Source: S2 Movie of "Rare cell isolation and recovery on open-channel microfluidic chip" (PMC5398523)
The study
The authors built a device that draws diluted whole blood through an open chip patterned with micropillars, meant to sort circulating tumour cells (CTCs) from blood cells by size. The device also has an optical system with automatic cell detection, motorised stages and a micropipette mounted perpendicular to the chip.

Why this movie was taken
It shows the micropipette step, aimed at single CTCs on the chip. The view is through an inverted microscope, as one panel. The round outlines are PDMS micropillars in a hexagonal pattern; the spaces they surround are the pockets. In the chip chosen for the main experiments, pillars are 18 µm wide and 7 µm apart, and pockets about 32 µm across. The caption does not name the cells; they may be GCIY-EGFP human gastric cancer cells (green), used elsewhere in the paper. The cross and blue mark are overlays; their meaning is not stated. Frame interval and scale bar are not given.

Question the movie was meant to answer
What happens to a selected cell, and to its surroundings, when the micropipette is used on the open chip?

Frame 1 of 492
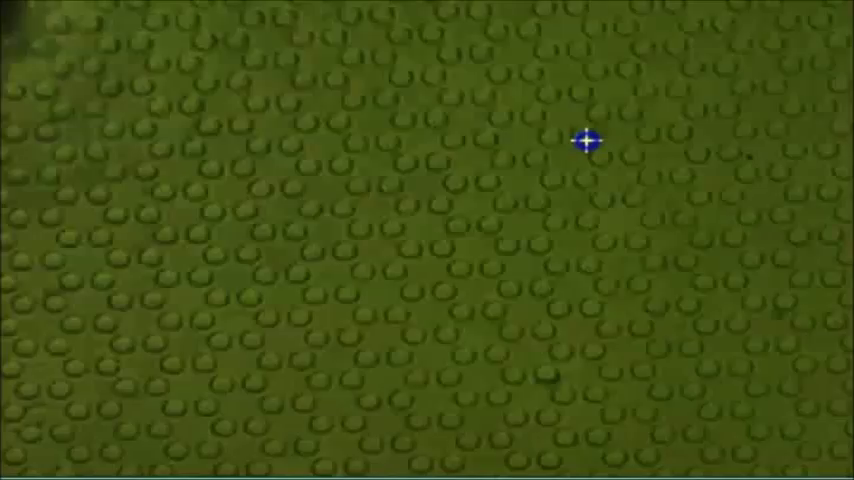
The system is an open sieve that sorts blood cells by size and deformability. PDMS micropillars stand in hexagonal rings around pockets. In the chip used for the paper's main experiments, 7 µm gaps separate the pillars. Red cells, flexible discs about 8 µm wide and 2 µm thick, fold through such gaps, and most leukocytes can squeeze through more slowly. A carcinoma cell is usually larger, with a bulky nucleus that resists deformation, so it should lodge in a pocket. Held this way, it is not necessarily adherent: carcinoma cells in suspension are rounded, and firm attachment takes time and a suitable surface. The open top lets a micropipette reach a cell from above, and the movie tests whether fluid forces can move one cell while sparing its neighbours.

At the start, the array is intact and most pockets look empty, with no visible carpet of blood cells. One pillar-sized spot, left of centre, is brighter than its neighbours and may be an EGFP-expressing GCIY cell on or against a pillar; EGFP would mark its cytoplasm. The signal is weak against the bright background, so that identity is a guess. A dark body beside a pillar lower in the field could be a cell or debris. No pipette action is evident yet, and the cross covers whatever lies beneath it.

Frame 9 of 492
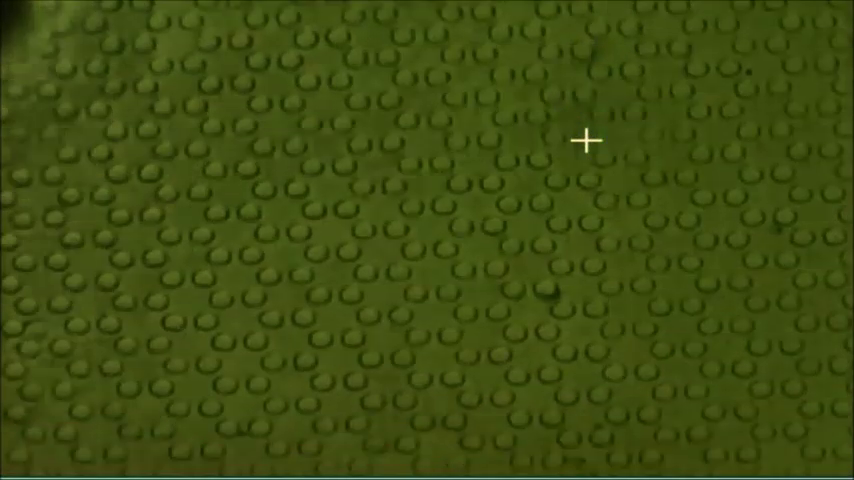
The chip is being carried sideways under the field, probably by the motorised stage; no cell is moving on its own. Pillars shift together, and the dark body keeps its place beside its pillar, as does a smaller dark speck further off. Something merely suspended in the fluid could lag or swirl when the chip starts moving, so these bodies are probably wedged, settled or stuck, although that does not show whether they are cells. Taking the main-experiment pillars (18 µm, with 7 µm gaps) as the ruler, the array travels roughly 85 µm, about two pocket spacings.

The pillars stay evenly ringed and no body leaves a pocket, so there is no sign yet of suction or a jet. The move may be bringing a chosen site toward the pipette. A faint smudge now lies where the mark had covered the chip, but it may be only residue of the fading overlay. The bright spot suggested earlier as an EGFP cell no longer stands out, so that guess is weakened.

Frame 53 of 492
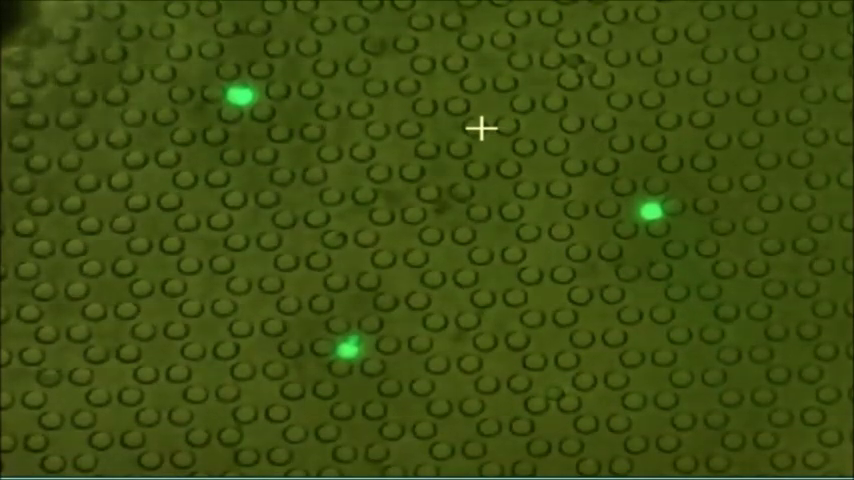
Three strongly EGFP-positive cells, most likely GCIY tumour cells, have been brought into the field, each held in its own pocket. They are carried by the chip: they keep register with the pillars and with one another during a fast move, then stay put once the array stops. That fits cells confined by the pillar rings, settled or weakly adherent. It does not prove a firm hold, because a thin liquid layer is dragged along by the chip and would carry loose cells with it.

Bright, compact EGFP suggests they retain cytoplasm behind largely intact membranes, though it does not prove viability. Two look rounded, as unspread carcinoma cells do. The third has a side lobe, possibly a bleb, a touching fragment or a second small cell; glare blurs the outlines.

The cross has shifted but lies on none of them, and no cell shows pipette flow. The faint bright spot in the first note was almost certainly not an EGFP cell, and the dark body beside its pillar shows no EGFP here.

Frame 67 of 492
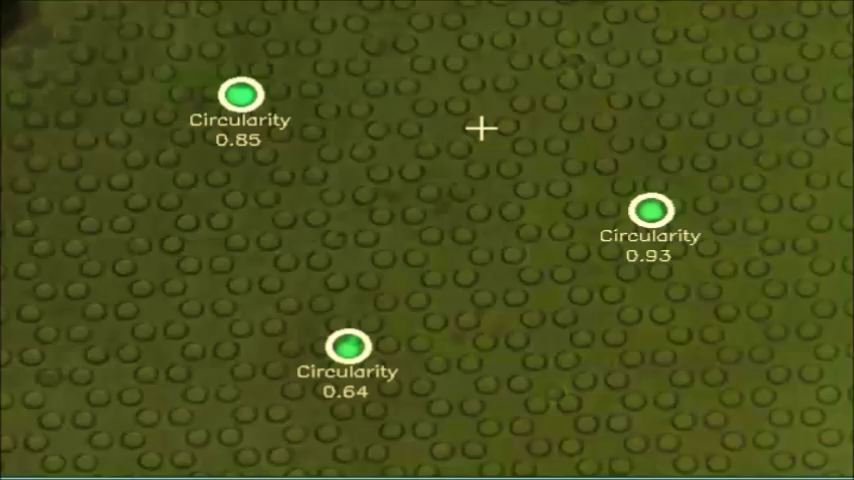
The three EGFP-positive cells stay in their pockets, and what changes is that the detection software now singles them out by fluorescence and scores their shape. Only they pass the threshold. The dark body does not, which fits its lack of EGFP.

Using the pillars as a ruler, each cell's glow spans roughly 20 µm, probably overestimated by glare. That is well above the 7 µm gaps but smaller than a pocket, as expected for size-based retention.

The scores of 0.93 and 0.85 fit unspread cells, which the contractile actomyosin cortex normally keeps rounded. The third cell scores 0.64 because its side lobe is part of the detected shape, supporting a real irregularity. A bleb, an attached fragment, a doublet or pressure from a pillar could each explain it, so a low score need not mean a dying cell.

The paler look under the rings is probably a display transition rather than EGFP loss. No pipette flow is visible yet.

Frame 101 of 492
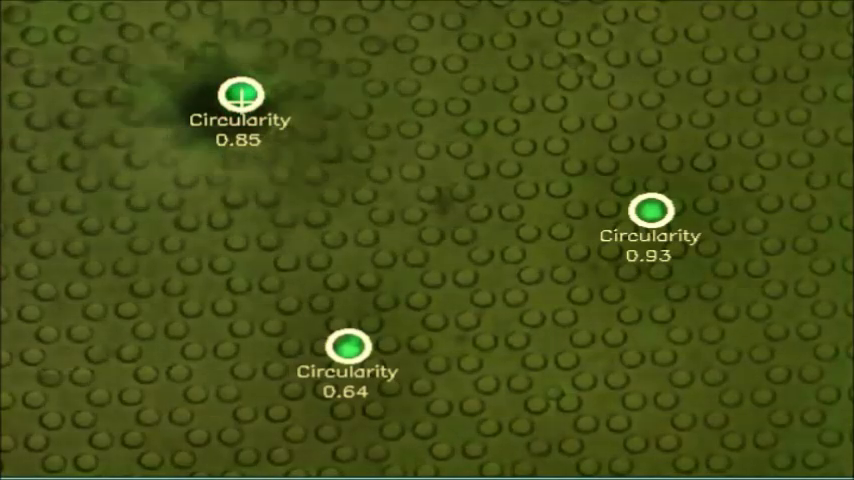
The cell scoring 0.85 has been chosen, and the micropipette now appears to be over its pocket, but the cell has not visibly responded. The cross settles on this cell and briefly changes appearance, probably a selection. A dark body at the field edge then disappears as a soft shadow appears around the target, so that body was probably the waiting pipette. The array stays still, meaning the tool came to the cell.

The shadow and blurred nearby pillars fit an out-of-focus tip above the open chip, perhaps with a disturbed liquid surface. They do not show crushed pillars or dying cells.

The target's EGFP remains inside its ring, with no drift, stretching or leakage to suggest suction, although overlays could hide small changes. The other two cells stay put, roughly 265 and 340 µm away by the pillar ruler. Suction weakens steeply with distance, so their spacing should help protect them once flow begins.

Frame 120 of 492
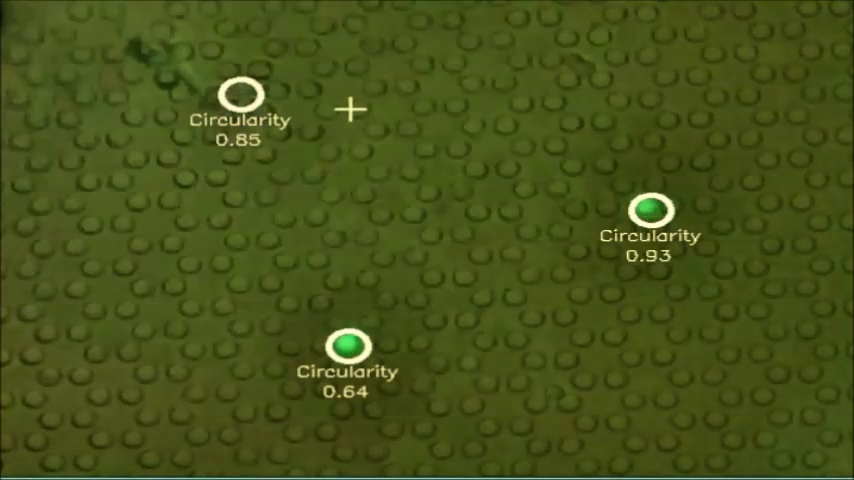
The selected cell leaves its pocket almost at once, most likely drawn into the micropipette. Its EGFP is gone when the pillars around it abruptly become high-contrast, and its ring is still empty once the view clears. Tearing could also remove the signal, because freed EGFP would dilute, so capture of an intact cell is not proven. The fast exit fits a cell that was wedged or weakly attached, since suction drag rarely frees firmly adherent cells so quickly.

The disturbance is roughly hexagonal, reaches about 100 µm strongly and fades by about 200 µm. Beyond it the whole array is drawn toward the tip: pillars move inward about 6 µm at 200 to 250 µm and 2 to 3 µm at 400 µm, then spring back. This points to elastic PDMS, probably bent by the tip pressing or sucking on it; liquid thinned among the pillars could add to the pattern.

Both neighbouring cells keep their EGFP but not their exact places. As the pillars recoil they end about 6 µm closer to the pick than before, so removal was local but the disturbance was not, and these cells are only loosely held. A streak and dark patch beside the empty pocket may be the withdrawing tip or residue.

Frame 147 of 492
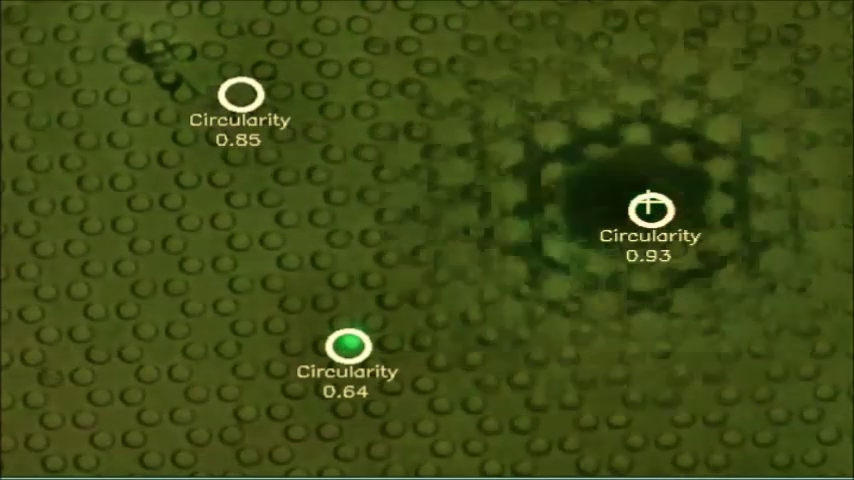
The second target, scored 0.93, is first nudged inside its pocket and then gives it up as abruptly as the first, so it too was loosely held. After the first pick its EGFP slides roughly 10 µm or slightly more from where it was detected, broadly toward the first pocket, and pokes past the ring between two pillars, while the pillars are back in place. Fluid moving as the pipette lifted off is a likely cause. The cross settles on the new position, so the aim followed the cell. In other thin suspensions, unattached cells also drift between picks and must be located again (PMC4746594).

The EGFP persists while the pipette's shadow arrives, then is gone once the surrounding pillars are disturbed. Because the shadow alone did not hide the signal, suction or flow at the tip probably moved the cell; a final check needs the tip to leave, and intact capture is still unproven.

The disturbance is again roughly hexagonal, strong to about 100 µm. This repeat points to the tip, pillar lattice and PDMS rather than the cell.

The 0.64 cell, roughly 270 µm away, keeps its pocket and EGFP but sits about 7 µm from its original spot. Dark material beside the first pocket stayed while the pipette travelled, so it is residue, bubbles or local damage, not the withdrawing tip as I suggested.

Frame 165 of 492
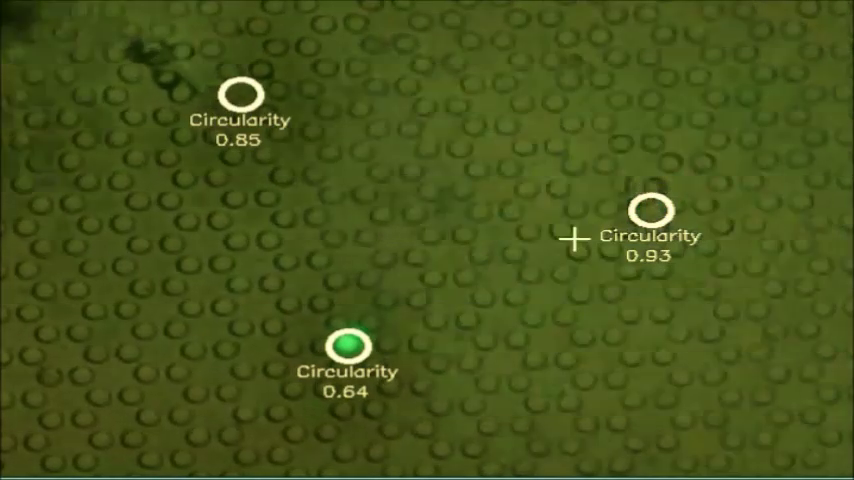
The second pocket is confirmed empty, so the 0.93 cell has left the sieve. With the view clear, no EGFP remains inside its ring or in nearby pockets, so the cell was not merely hidden or pushed next door. Whole-cell aspiration is the simplest reading, although lysis followed by dilution of EGFP is not excluded.

The disturbance held nearly steady, with weaker effects reaching roughly 180 µm by the pillar ruler, and then vanished abruptly. During the hold the array around the 0.64 cell was drawn about 5 µm toward the tip, and the cell's EGFP shifted the same way and returned with the pillars. Since EGFP emission moves too, this is a real movement of the chip rather than a change in shading, so elastic bending of PDMS by the tip is likely and a steadily held, thinned liquid layer need not explain it all. The pillars are back in register, with only slight darkening beside the pocket.

The 0.64 cell, roughly 270 µm away, keeps its pocket and EGFP, so the forces there were too weak to free it. A dark shadow at the far corner is probably the retracted pipette, while the residue near the first pocket persists.

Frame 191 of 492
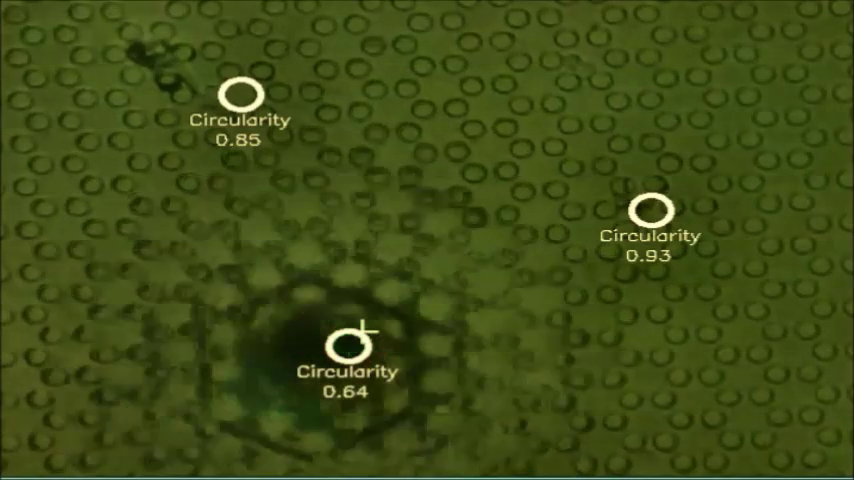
The third target, the cell scored 0.64, now appears to leave its pocket as the other two did. Its EGFP persists while the pipette's shadow crosses the array and the dark tip reaches its edge, then is missing from the ring once the surrounding pillars are disturbed. Loss at this step, rather than on arrival, again points to suction or tip-driven flow, and its irregular shape gave no obvious extra hold. The faint glow beside it, from the side lobe or glare, is no longer visible either.

A dim greenish haze lies next to the empty ring. It could be EGFP light from the cell displaced or inside the tip, leaked EGFP, or image residue, so intact capture needs a clear view.

The disturbance again has a strong hexagonal zone about 100 µm in radius and weaker effects toward 200 µm. Its recurrence around a differently shaped cell supports an origin in the tip, the PDMS and the liquid. The shadow that left the far corner was probably the parked pipette, as suspected.

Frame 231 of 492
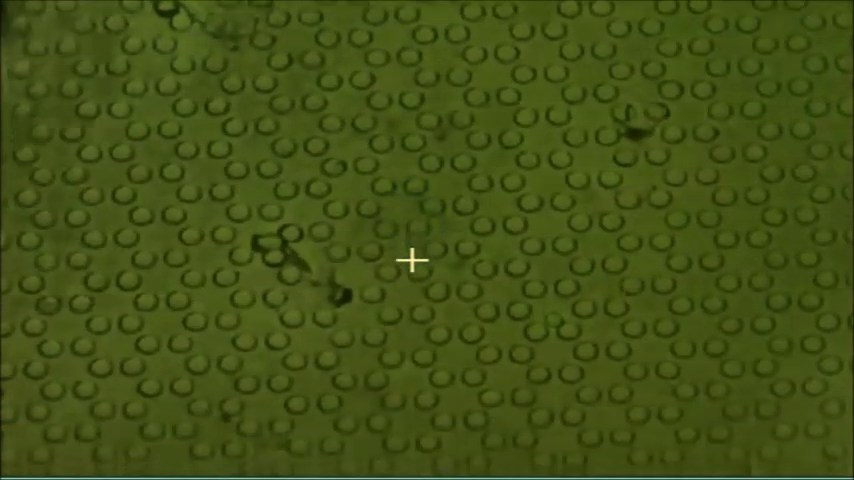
The third pocket is now confirmed empty, so all three EGFP-positive cells have left the sieve. The greenish haze stayed beside the target without spreading, then vanished with the disturbance. Freely leaked EGFP would probably have spread or washed away, so light from a cell in the tip, or scattered by it, seems more likely. Even so, neither intact capture nor viability is shown.

During the hold, pillars 200 to 250 µm away were again drawn about 6 µm toward the tip, and the array then recovers abruptly, but not perfectly. With the software rings gone, dark marks appear at the second and third pockets, and a streak runs toward the first. Near the third, a few pillars look bunched and dark-edged. The marks travel with the pillars as the chip moves on about 75 µm, so they are attached. Tip contact probably bent PDMS or left residue, which strengthens the case for mechanical contact alongside suction. My earlier report of only slight darkening at the second pocket understated the damage, because the ring hid it.

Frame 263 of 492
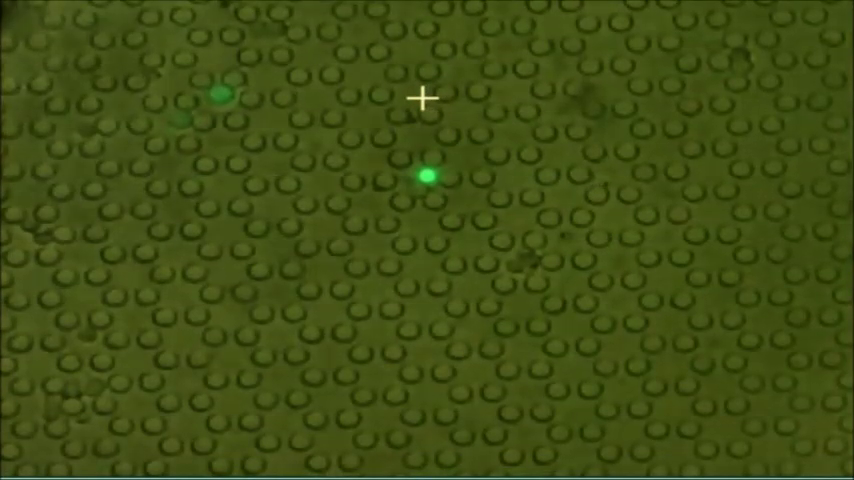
The chip has moved on roughly 410 µm, by the pillar ruler, to a fresh part of the sieve that holds at least two more EGFP-positive cells about 180 µm apart. They keep the same spacing throughout the move and stay put once the array stops. As with the first three, that fits confinement by the pillars, but the liquid may have carried them with the chip, so it does not show a firm hold. The bright cell is compact and sits off-centre against pillars of its pocket, which fits a rounded tumour cell lodged there with its cytoplasm retained.

The other cell is dimmer and more diffuse, with a still fainter patch in the neighbouring pocket. EGFP level varies between cells of one line, but a leaky membrane, a dying cell or a different focal height would also weaken it. The patch could be a fragment or another dim cell.

Clumps of dark material mark several pillars here, where no pipette has been seen to act. Residue can therefore arise without tip contact, although the marks seen after picking still suggest contact. No pipette flow is visible yet.

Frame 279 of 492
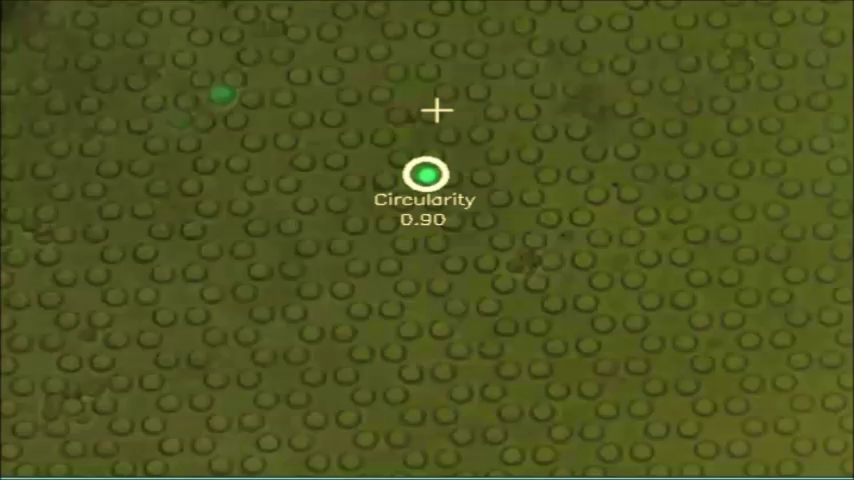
The sieve and its cells stay still while the software makes a biological choice: only the strongly EGFP-positive cell is accepted as a target. It scores 0.90 for circularity and its detected area is roughly 17 µm wide by the pillar ruler. Both fit a rounded, unspread tumour cell too large for the 7 µm gaps, its shape probably set by cortical tension.

The dimmer cell also keeps its pocket and looks about one pillar wide, so it is more likely a whole cell than a fragment. Yet only a few specks of it pass the brightness threshold, and it gets no ring or score. Low expression, a leaky membrane or a different focal height could each explain this, so rejection does not mean it is dead or not a tumour cell. The still fainter patch beside it is missed altogether.

The paler view again follows detection, supporting a display transition rather than EGFP loss. The cross has begun to shift but is not on the target, and no pipette flow is visible.

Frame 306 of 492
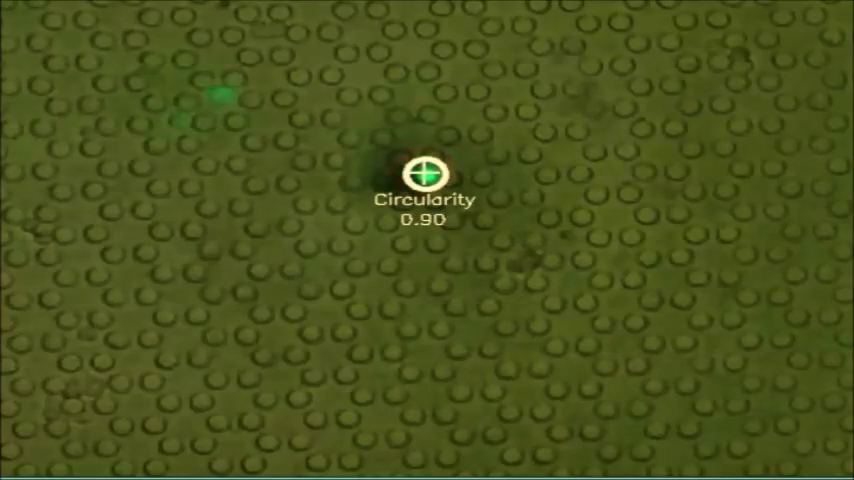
The strongly EGFP-positive cell is still held in its pocket while the micropipette arrives, so approach alone again does not free a cell. The cross settles on it and briefly changes appearance. A dark shape at the far corner then disappears as a dark tip and its shadow appear at the target's edge. EGFP remains inside the ring with no obvious drift or streaming, although the cross hides part of the cell. The nearby pillars show no hexagonal disturbance yet, so strong suction or contact has probably not begun.

The dimmer cell, roughly 180 µm away, also keeps its place. Before the tip arrived it looked compact, which strengthens the case for a whole cell. A diffuse glow then appears around it and the fainter neighbouring patch. EGFP leakage is possible, but the abrupt onset as the pipette moves, with other greenish patches far away, favours altered lighting or video processing.

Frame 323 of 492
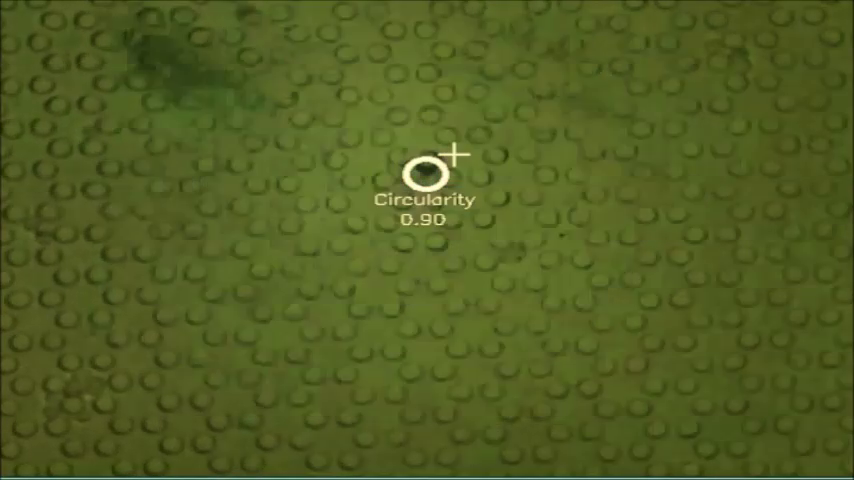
The fourth target, the strongly EGFP-positive cell scored 0.90, leaves its pocket as abruptly as the first three, so it too was probably wedged or weakly attached. Its EGFP is lost as the pillars become distorted and stays absent once the view clears. Aspiration into the tip is likeliest. A faint greenish haze beside the tip neither spreads nor streams, which gives little support to lysis, but intact capture is unproven.

The disturbance holds almost unchanged, then vanishes abruptly. The strong zone reaches about 100 µm, weaker effects fade near 200 µm, and pillars beyond it are pulled 4 to 5 µm inward, again fitting PDMS bent by the tip, with thinned liquid possible. The pillars regain their spacing, but a dark mark remains in the emptied pocket, perhaps residue or tip damage.

The dimmer cell, which was not selected and lay about 145 µm from the tip's centre, does not hold its place. As suction begins its EGFP jumps 15 to 20 µm toward the tip, clearly more than the roughly 6 µm by which the pillars move there, so the cell slides within its pocket. When the disturbance ends, its signal is no longer distinct. A dark shadow, probably the withdrawing pipette, lies over that region, so its fate needs a clear view.

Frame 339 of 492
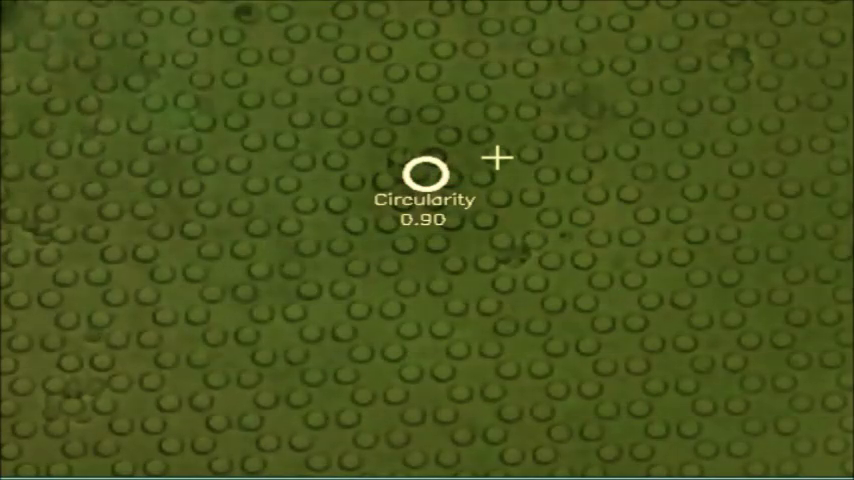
The fourth pocket is now confirmed empty, and so is the pocket of the dimmer cell that nobody selected. With the pipette's shadow gone, no EGFP remains inside the target's ring or in the pockets around it. Whole-cell aspiration remains the simplest reading, though intact capture and viability are still not shown.

The dimmer cell, roughly 180 µm from the target, has lost all signal at its own site while the pillars there are back in place and in focus, so a focus change does not explain it. Only the fainter neighbouring patch remains, at about half its former strength. The cell had already slid toward the tip during suction, so it was probably drawn in or washed away as the pipette lifted; lysis is also possible. A single pick can therefore remove a loosely held, non-target cell. In other thin suspensions, too, larger pipettes collected more cells from a larger volume (PMC4746594).

The dark spot inside the ring fades as the tip leaves, but the nearest pillars stay blurred and dark-edged, perhaps from residue, a changed liquid film or tip contact. After the first clearing the array holds still; only the cross moves off, and the pipette is probably parked at the far corner.

